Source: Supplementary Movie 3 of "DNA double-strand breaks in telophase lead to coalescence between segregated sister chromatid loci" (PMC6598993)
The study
The authors arrest budding yeast (Saccharomyces cerevisiae) in telophase with the thermosensitive cdc15-2 allele at 37 °C, make DNA double-strand breaks, and examine the cell cycle, the segregated chromosomes and the spindle.

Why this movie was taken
It is one of three short films following a tagged sister locus pair in single cells. The locus is the telomere region of the right arm of chromosome XII, marked by a tetO array bound by TetR-YFP (shown green); a soluble TetR-YFP pool also gives diffuse nucleoplasmic signal. The strain is probably FM588, filmed about 1 h after adding phleomycin (10 µg/mL), which makes random breaks; the movie legend itself does not state strain or treatment. Single panel, one focal plane, wide-field. The white lines are not explained, but are probably cell edges from bright field. Stated timing: 2 s per frame for 2 min; the file holds more frames than this implies, so some may be repeated or interpolated. No clock or scale bar is evident.

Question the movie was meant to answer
How do the two sister telomere signals move and lie relative to each other over this short time?

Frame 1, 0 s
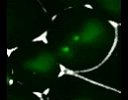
This budding yeast cell has divided its nucleus but cannot leave mitosis. At 37 °C, Cdc15-2 fails in the mitotic exit network, so mitotic Cdk activity should stay high and, before damage at least, the elongated spindle should persist. TetR-YFP bound to the tetO array marks the right telomere of chromosome XII on each sister. That arm carries the rDNA and is known to separate late, but in undamaged cdc15-2 arrests segregation appears complete even for such difficult regions (PMC4723626). The film asks how mobile the sisters are, and whether they stay apart, probably after phleomycin has broken DNA at random sites.

The cell is in a late-anaphase/telophase-like state: unbound TetR-YFP fills two well-separated nuclear lobes, one in each cell body. The sister telomeres are resolved as two foci, yet they lie between the lobes, only about a quarter as far apart as the lobe centres. One focus borders a lobe; the other sits in faint haze, perhaps a nuclear bridge. If the paired notches in the outline mark the neck, both foci are in the same cell body. A completed arrest makes a return after damage more likely than lagging, but one focal plane and one time point cannot distinguish these.

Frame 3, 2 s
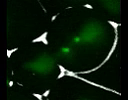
The sister telomeres hold their arrangement over these 2 s. The two foci stay resolved, with the gap between them and their alignment nearly unchanged, and both remain between the nuclear lobes. The cell outline and the lobe across the neck shift together by about 0.1 µm, if the cell body is 5 µm wide, so that part is the cell drifting rather than chromosome transport. The adjoining lobe shifts less. Relative to the outline, each focus moves by less than 0.1 µm, close to the positional uncertainty. The slight widening of the focus nearer the neck is also too small to read as chromatin stretching or the array splitting.

This excludes a large, rapid jump or merging, but says little about slower movement. In other work, even fast anaphase spindle elongation runs at roughly 1 µm per minute, only a few hundredths of a micrometre in 2 s. Gradual spindle-driven approach or separation could therefore be under way unseen, as could small thermal jiggling of the chromatin. Lagging and moving back after damage both remain possible.

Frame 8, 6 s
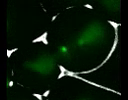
The two telomeres now move independently within the arrested cell. While the cell outline stays put, the focus bordering the nuclear lobe slips sideways and toward the cell's curved outer wall in one quick step near 3 s, and dims. The focus nearer the neck moves less, mainly by 6 s. Their separation grows by roughly a fifth and the line joining them swings closer to the cell's long axis. The lobe tapers toward the displaced focus, so nucleoplasm and telomere probably shift together.

If the cell body is about 5 µm wide, the larger step is about 0.3 µm, far too quick for steady spindle elongation. Constrained chromatin jiggling or nuclear flexing is more likely; a brief pull cannot be excluded. The dimming probably means the telomere left the focal plane, so the true separation is uncertain. The neck-side focus is rounder again, which argues against lasting stretching. Exposures are 2 s apart, so smooth motion would also look stepwise. One step does not establish directed separation.

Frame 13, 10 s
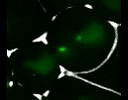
The lobe-side telomere now reverses its earlier excursion, swinging across the cell away from the curved outer wall without getting closer to the neck. It starts around 8 s and takes its largest step by 10 s, about 0.4 µm in all if the body is roughly 5 µm wide. The adjoining nuclear lobe changes shape with it, its taper giving way to a blunter edge, while the other lobe and the cell outline hold still. So this is local motion of nucleus and chromatin, not cell drift.

The sister near the neck moves much less, slightly toward the neck, and their separation grows by under a tenth; mostly the pair turns, now lying nearly parallel to the axis between the lobes. A sideways swing that reverses within seconds fits a tethered chromosome end carried by a flexing nuclear envelope better than steady spindle pulling, although brief microtubule pushes remain possible. The neck-side focus looks elongated at 10 s. That could be transient array stretching or movement during exposure, and one frame cannot decide.

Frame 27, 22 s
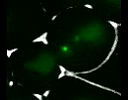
The sister telomeres draw closer over these 12 s, and both contribute. The neck-side focus moves away from the neck, the other edges toward it, and their separation falls by about a quarter. Closure is uneven: the gap narrows slowly until about 16 s, the neck-side telomere swings briefly back toward the neck at 18 s, and then the largest drop comes in one step by 21 s. The foci never merge, and their spacing is now close to that at 0 s, so the earlier widening was an excursion rather than progressive segregation.

The lobe-side telomere dims strongly while its sister stays bright. Bleaching alone is therefore unlikely; it has probably moved out of focus, and some of the apparent approach could be motion in depth. Its nuclear lobe tapers toward it again before the focus stands clear of the lobe edge, which supports linked chromatin and envelope movement.

The neck-side focus is compact again by 12–15 s, so its elongation was transient. Confined, reversible chromatin motion explains this best. Active pulling together remains possible, but the return to the starting spacing does not show it.

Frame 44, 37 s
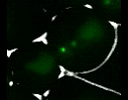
The sister telomeres now come closer than at any earlier point, mainly because the lobe-side one travels about half a micrometre, largely toward the neck, again assuming a 5 µm body. Until about 28 s the pair shifts together with little change in spacing. The lobe-side telomere then keeps going while its sister swings back and edges neckward, closing the gap by about a fifth, below its starting value. The foci stay resolved.

The lobe-side nuclear lobe rounds up and its edge withdraws as the telomere moves away, leaving only faint haze between them. Telomere and envelope can therefore move oppositely, which weakens the tight coupling I proposed earlier. The lobe centres do not converge appreciably, so spindle collapse is not needed; probably the chromatin slides within a thin nuclear bridge.

This more sustained motion makes active pulling or elastic recoil more plausible, but confined wandering still fits. The partial rebrightening may be refocusing, so depth still blurs true spacing.

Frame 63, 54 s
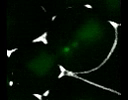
The sister telomeres approach, recoil and approach again within 17 s, so their closeness is reversible. Spacing falls by about a fifth by 42 s, largely because the neck-side telomere moves away from the neck. The lobe-side one then swings toward its lobe and the curved outer wall, about half a micrometre by 48 s if the body is 5 µm wide, stretching the gap to nearly 1.5 times its minimum. It returns by 54 s, restoring roughly the 42 s spacing. The foci never merge.

This back-and-forth weakens the case I made at 37 s for sustained pulling; tethered, confined chromatin motion fits better, though brief alternating forces remain possible. The lobes stay far apart, so whole-spindle shortening is not driving these approaches. The adjoining lobe again extends haze toward the telomeres at 54 s, consistent with a flexible nuclear bridge.

Both telomeres are dimmer by 54 s. The nucleoplasm also fades steadily, so bleaching contributes, but defocus probably does too. A neighbouring cell's focus disappears as well, but it had only appeared around 28 s at the field's edge, so it is no guide to bleaching or shared focus. Depth may still distort true spacing.

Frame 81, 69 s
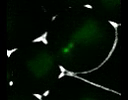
The sister telomeres move into their tightest arrangement so far, and stay there. For the first 7 s they wander with spacing near its 54 s value. Between 61 and 64 s both then step inward: the neck-side telomere moves away from the neck, mostly toward the curved outer wall, and the lobe-side one toward the neck, each by about 0.2 µm if the body is 5 µm wide. Spacing falls by a quarter to a third, to just under 0.6 µm, and changes little through 69 s. Their edges blur together but two peaks remain, so this is close proximity, not demonstrated coalescence or pairing.

Both telomeres are brighter again at 69 s although the nucleoplasm keeps fading, so much of the dimming at 54 s was focus, not bleaching. Sharing a focal plane makes the approach more convincing, though depth remains unmeasured. The adjoining lobe draws out toward the pair while the other lobe stays put, suggesting local nuclear deformation rather than spindle collapse. A brief hold could be transient contact or tethering, but confined chromatin motion still explains it.

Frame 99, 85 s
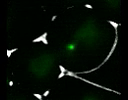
The sister telomeres become indistinguishable for the first time, forming one focus by 85 s. Before that, between 69 and 74 s, both travel 0.4–0.5 µm away from the neck, if the body is 5 µm wide, turning as a pair and drifting apart to about 0.75 µm. The hold I described at 69 s was therefore brief. The pair then swings back while its spacing shrinks to about 0.5 µm by 79–82 s. The last resolvable gap disappears within about 3 s.

The single focus is brighter than either earlier one and lies between their last positions, so overlap of both arrays is more likely than one leaving focus. Light microscopy cannot tell contact from a gap below roughly 0.25 µm, or from separation in depth.

The nuclear lobes remain nearly as far apart as before, so these chromosome ends can meet without the spindle collapsing. In damaged cells, such proximity could let a sister serve as a repair template, but these frames show neither pairing nor repair, and confined wandering could also produce a chance encounter.

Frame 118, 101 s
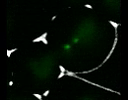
The sister telomeres' close association proves short-lived. They stay merged beyond 90 s, travelling about 0.4 µm as one focus away from the curved outer wall, then resolve again by 93 s. From the first single focus, just before 85 s, overlap lasted roughly 8 to 12 s. The two reappearing foci are each dimmer than the merged one, which supports two superimposed arrays at 85 s.

Separation is quick: just under 0.6 µm at 93 s and about 1.1 µm at 98 s, if the body is 5 µm wide, before the gap shrinks by nearly a fifth by 101 s. One telomere moves toward the adjoining lobe while the other swings back on the neck side. They cannot be matched with certainty to the earlier pair, because identity was lost during overlap.

This outward speed, roughly 0.1 µm/s, far exceeds spindle elongation, and the lobes stay about equally far apart through this interval. Elastic recoil or confined chromatin motion is more likely. The adjoining lobe narrows and draws out toward the telomeres, so nuclear flexing may contribute. The encounter was thus reversible, with no sign of stable pairing, although brief contact remains possible. The neck-side focus broadens only momentarily at 98 s.

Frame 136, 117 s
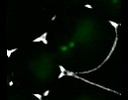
Both sister telomeres drift toward the neck, and the lobe-side one travels farther, about 0.5 µm against 0.3 µm if the body is 5 µm wide, so they close on each other while moving the same way. Their spacing fluctuates on the way: it widens briefly at 106 s, narrows by 109 s and ends at about 0.7 µm, a fifth below its 101 s value. They stay resolved, so the earlier overlap is not repeated.

The lobe-side focus stretches along the pair's axis only at 106 s and is compact by 109 s, suggesting transient chromatin extension or movement during exposure. It now stands farther from the adjoining lobe, whose edge does not follow it fully, while both lobes keep their places. Sliding within a nuclear bridge therefore fits better than spindle shortening, though a shared pull or bridge flexing could produce the common drift.

Across nearly two minutes the sisters repeatedly approach, overlap briefly and separate, showing mobility and proximity but not stable pairing or repair.

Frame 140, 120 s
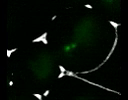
The sister telomeres reverse their neckward drift and close up again. Both shift away from the neck, but the neck-side one travels farther, about 0.3 µm against less than 0.2 µm if the body is 5 µm wide, so it catches up with its sister. The two exposures in this interval share the approach about equally, although the neck-side telomere makes most of its move in the last one, by 120 s. Spacing falls by just over a fifth, to a little under 0.6 µm, and the two foci remain resolved.

This reversal argues against a sustained neckward pull behind the preceding drift. Confined chromatin wandering, perhaps with bridge flexing, explains it better. The adjoining lobe's haze reaches nearer the lobe-side telomere, but the lobes hold their spacing over these 3 s, so again spindle shortening is not needed.

Over two minutes, then, the sisters make repeated, reversible approaches, with one brief overlap. That mobility could give a broken chromosome access to its sister, but this movie shows neither stable pairing nor repair, and without an undamaged comparison it cannot attribute the motion to damage.

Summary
In this cdc15-2 cell, failure of the mitotic exit network holds division in a telophase-like state: two nuclear lobes occupy two cell bodies, while TetR-YFP marks the chromosome XII right telomeres between them. The sisters begin resolved, about 1.3 µm apart if the body is 5 µm wide, and widen to about 1.7 µm by 10 s. They approach by 37–42 s, recoil by 48 s, approach again by 54 s and reach about 0.6 µm at 64–69 s. They become one brighter focus from about 83 s until after 90 s, resolve at 93 s, reach about 1.1 µm at 98 s and end just under 0.6 µm at 120 s. Quick reversals suggest tethered chromatin wandering, probably in a flexible nuclear bridge.

The lobes stay far apart, but their diffuse centres come about 5–7% closer, mostly between about 45 and 85 s. Slow, slight spindle shortening is therefore possible, although lobe reshaping and bleaching could mimic it, and it cannot explain the fast oscillations.

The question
The movie answers this clearly for apparent motion in this one cell. Both sister telomeres lie between the lobes, probably on one side of the neck, and move partly independently within about a micrometre. They alternate between separation (0, 10, 48, 98 s) and proximity (37, 54, 64–69, 120 s), with one overlap of roughly 8–12 s, during which the single focus moves about 0.4 µm, and are resolved by 93 s. Spacing tends to be smaller later, but 98 s shows this is reversible. In a companion film of another cell, by contrast, the two foci converge and, in frames sampled from about 43 s to the end, remain one focus.

It answers only partly what the proximity means. One focal plane cannot give true distance or prove contact. Without earlier frames or an undamaged control for this locus, lagging cannot be told from return after segregation, nor motion attributed to damage.

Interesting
First, both telomeres probably occupy one cell body, with faint nucleoplasm around them. One sister may have recrossed the neck or never crossed. In undamaged cdc15-2 arrests segregation appears complete even for difficult regions (PMC4723626), which favours recrossing. I am moderately confident of the position, less of its history. Filming from before damage, with neck and nuclear-envelope markers, would test this.

Second, the lobe across the neck from the telomeres has a taper pointing away from the neck that is clear until about 37 s, mostly gone by 54 s and does not return, even allowing for the lobe's fading. A spindle pole or astral microtubules may have relaxed their pull. My confidence in that cause is low. Tubulin and spindle-pole markers in optical sections, with and without nocodazole, would test it.

Third, telomeres step 0.2–0.5 µm within seconds, which seems large for envelope-anchored ends. Anchoring may be loose, the bridge itself may flex, or damage may raise mobility, since random breaks increase the motion of other loci in yeast (PMC8872016). I am confident of the motion, unsure of its cause. Three-dimensional tracking against an envelope marker, with and without phleomycin, would separate these.

